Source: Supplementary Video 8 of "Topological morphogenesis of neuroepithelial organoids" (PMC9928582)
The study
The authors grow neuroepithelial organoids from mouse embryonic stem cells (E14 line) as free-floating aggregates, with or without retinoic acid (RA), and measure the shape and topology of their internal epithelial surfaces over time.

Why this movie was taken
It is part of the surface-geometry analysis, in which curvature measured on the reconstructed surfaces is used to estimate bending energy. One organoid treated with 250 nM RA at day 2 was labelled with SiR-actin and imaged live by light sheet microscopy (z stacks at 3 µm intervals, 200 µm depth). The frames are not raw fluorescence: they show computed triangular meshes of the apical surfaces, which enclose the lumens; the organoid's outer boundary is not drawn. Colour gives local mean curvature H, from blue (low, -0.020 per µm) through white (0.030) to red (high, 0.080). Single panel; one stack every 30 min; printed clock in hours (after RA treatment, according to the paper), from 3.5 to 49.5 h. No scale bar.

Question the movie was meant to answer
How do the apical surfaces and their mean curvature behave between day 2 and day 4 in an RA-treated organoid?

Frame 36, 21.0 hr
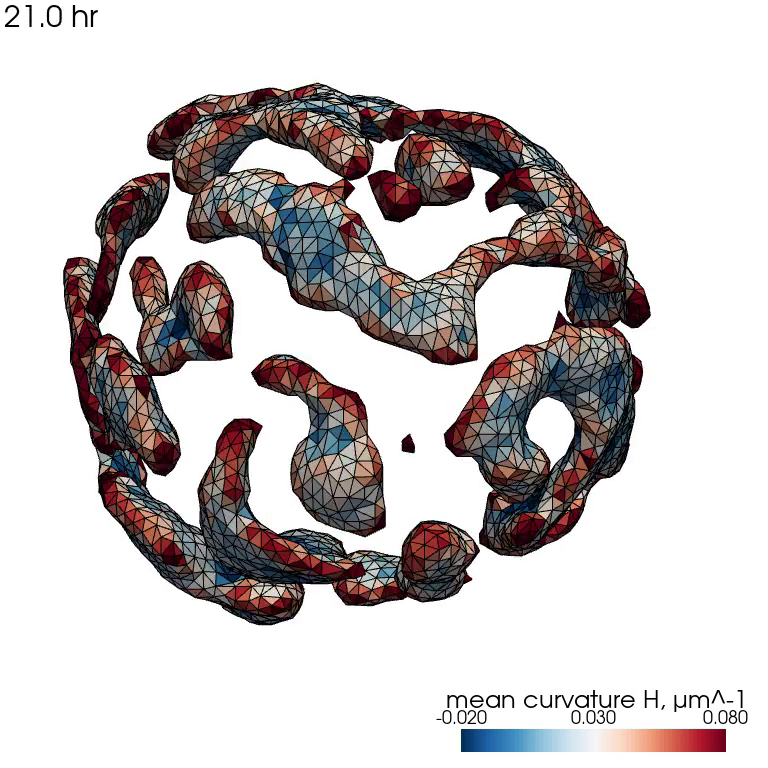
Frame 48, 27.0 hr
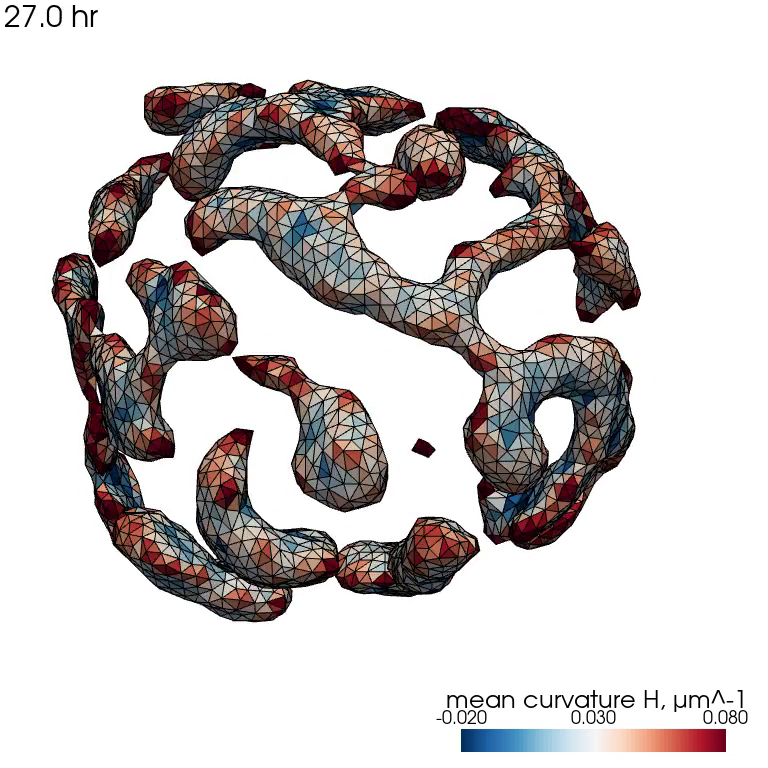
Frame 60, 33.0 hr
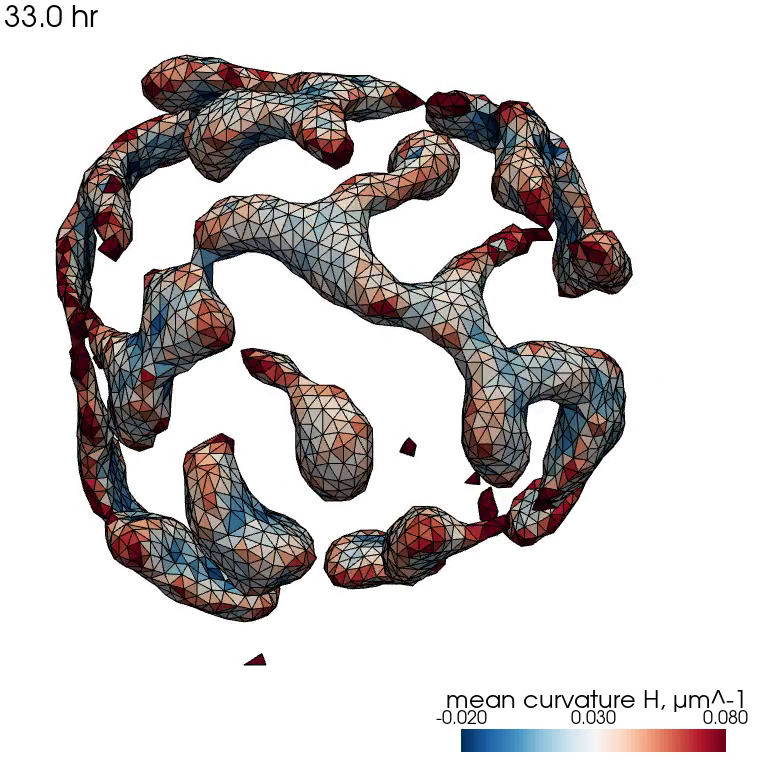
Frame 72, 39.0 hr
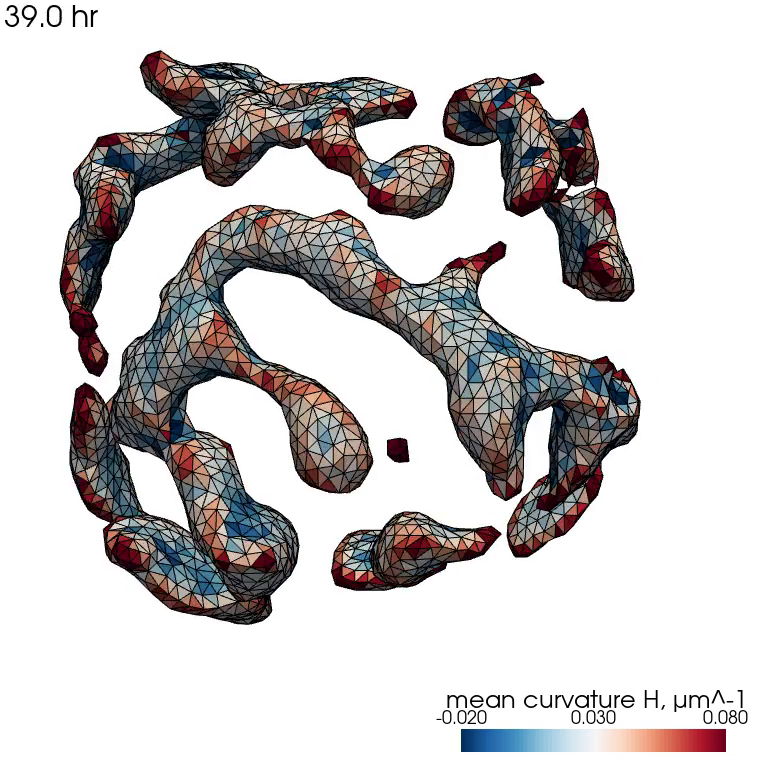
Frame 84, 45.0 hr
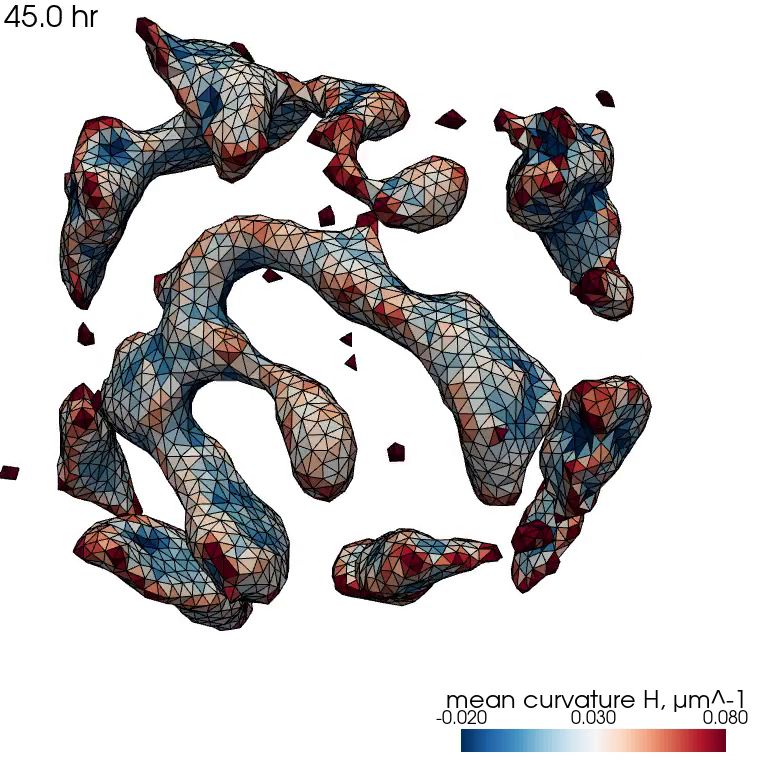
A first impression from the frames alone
A lumen segment appears to be handed from the ring to the hub, and a broad junction then parts. Frames: the ring's near arm joins the far peripheral arm by a broad arch from about 19-20 h and the hub by about 24.5 h. From about 40.5 h the far arm narrows away and parts, rejoins around 46.5-48 h and looks parted at 49.5 h. The near arm stays continuous with the hub and becomes its swollen end. So what was lost is not simply 'the hub's link to the ring': the hub keeps one arm and the other is cut off. Inference: this is a three-way reconnection (fusion, then fission elsewhere). It is notable because the parted arch was wide, not a marginal thread. Severing a wide lumen would require epithelium to close across it. Segmentation merging two close apical faces is the main alternative.

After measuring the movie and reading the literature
A brain-organoid cavity switches partners, then nearly parts
In one retinoic-acid-treated mouse neural organoid, part of a curved internal cavity joins a central cavity and its older connection then thins and fades sharply within about two hours; this shows in the original actin images as well as the computed surface, but whether the cavity was truly sealed off is untested.

This report covers one event in one organoid. The tests that would settle it, single z slices and a membrane or luminal reporter, cannot be run from the published movies.

Neuroepithelial organoids begin with many small apical cavities that fuse into tubes. The question is whether a segment can join the central 'hub' and then lose its old partner. In the mesh movie the sequence is as described: near and far arm form one arch by frame 33, hub contact flickers until about frame 43, and the arch parts at frame 75 while the near arm stays as the swollen end of the hub. A mesh alone proves little, because it is the highest class of a multi-Otsu threshold on SiR-actin at about 3 um voxels.

The paper's actin projection movie gives a check. It is the same organoid, mirrored (correlation 0.64 against 0.23), with raw frame equal to mesh frame plus 7 in 19 of 29 frames tested. A continuous speckled actin band fills the arch for about 14 h, narrows, and a dark gap opens at raw frames 81-82. The weakest point between hub and far arm falls from 70 to 45 grey levels within 1 h, over a background near 25. The far arm stays near 92 across the step and the hub-near-arm link stays above 85. The same measure sees the earlier join (30 to 69, raw 48-52). The loss is therefore local.

Several measurements limit the claim. The link was broad (about 12-21 um) until shortly before, but necked to about 8 um first, so a wide junction was not cut at once. The break is clean at grey level 55 but not at 45, where the parts stay connected in several later frames. Gap signal exceeds the blur estimate at three of five time points. One raw frame (95) is brighter just where the mesh rejoins (88), so rejoining has weak, non-sustained support. A thin or collapsed duct may persist, and actin cannot show whether a lumen was open. No cause was tested.

The paper names only trans and cis fusion in what was read. Its plots show lobule number rising and genus falling late in RA organoids, and its counters are net, so partings are included but unnamed. Extended Data Fig. 4 was not opened. Link pinching is known from vessel pruning (PMC4401649, 57 events). This is probably a new case of a known kind, seen once.

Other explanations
1. Connection persists as a thin, collapsed or dim duct (about 0.4; compatible with the actin change seen). For: intermittent link at grey level 45, excess gap signal at 3 of 5 points, mesh link returning at 87-92. Against: sharp local step and a concave hub edge facing the gap. Not separable here.

2. Two close apical faces merged by segmentation, never joined (about 0.1). For: 2.76 x 2.76 x 3 um voxels, highest multi-Otsu class per frame, short edges collapsed. Against: the raw arch is a continuous granular actin band for about 14 h. Deciding test (single slices) cannot be run.

3. Global dimming, bleaching or threshold jump makes the cut (about 0.05). Against: far arm steady across the break and flat 2D thresholds. It may contribute to the late mesh rejoining, when the 2D top threshold falls from 124 to 106.

4. Projection overlap or rotation (about 0.1). Against: the 3D mesh and the mirrored projection part at matched frames. Both views are along about the same axis, so this is not a full exclusion.

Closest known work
Nearest opened: PMC4401649 (passages). Zebrafish vessel pruning, 57 events with cell-level imaging: links of a lumenised network thin, lumen collapses or splits, cells rearrange, resembling fusion in reverse. Same kind of change; here it is neuroepithelium, one event, actin only.

PMC9928582 (source, opened): same data; reports fusion and net N and g, not this exchange.

PMC12390842 (passages): human brain organoids; lumen number rises then falls through fusion; passages returned do not describe lumen splitting.

PMC4401640 (abstract only): vessel regression as anastomosis in reverse.

Left as new: one likely join-then-part exchange in an RA-treated neuroepithelial organoid. The search was short (3 completed queries), so absence elsewhere is not established.

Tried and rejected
Threshold jump as the cause of the cut: 2D Otsu levels are flat, though the 3D threshold was not available. Automatic arch thickness from the mesh silhouette: dominated by column choice, not used. The hub's upper prong as a second parting: by eye it thins and goes in raw, but its bottleneck measure reads near background (28-30) even while the thread is visible, so this control failed and is not used. First registration script gave no output; an offset scan was cut short and redone. Two last literature searches and the unopened figures could not be run because calls ran out.

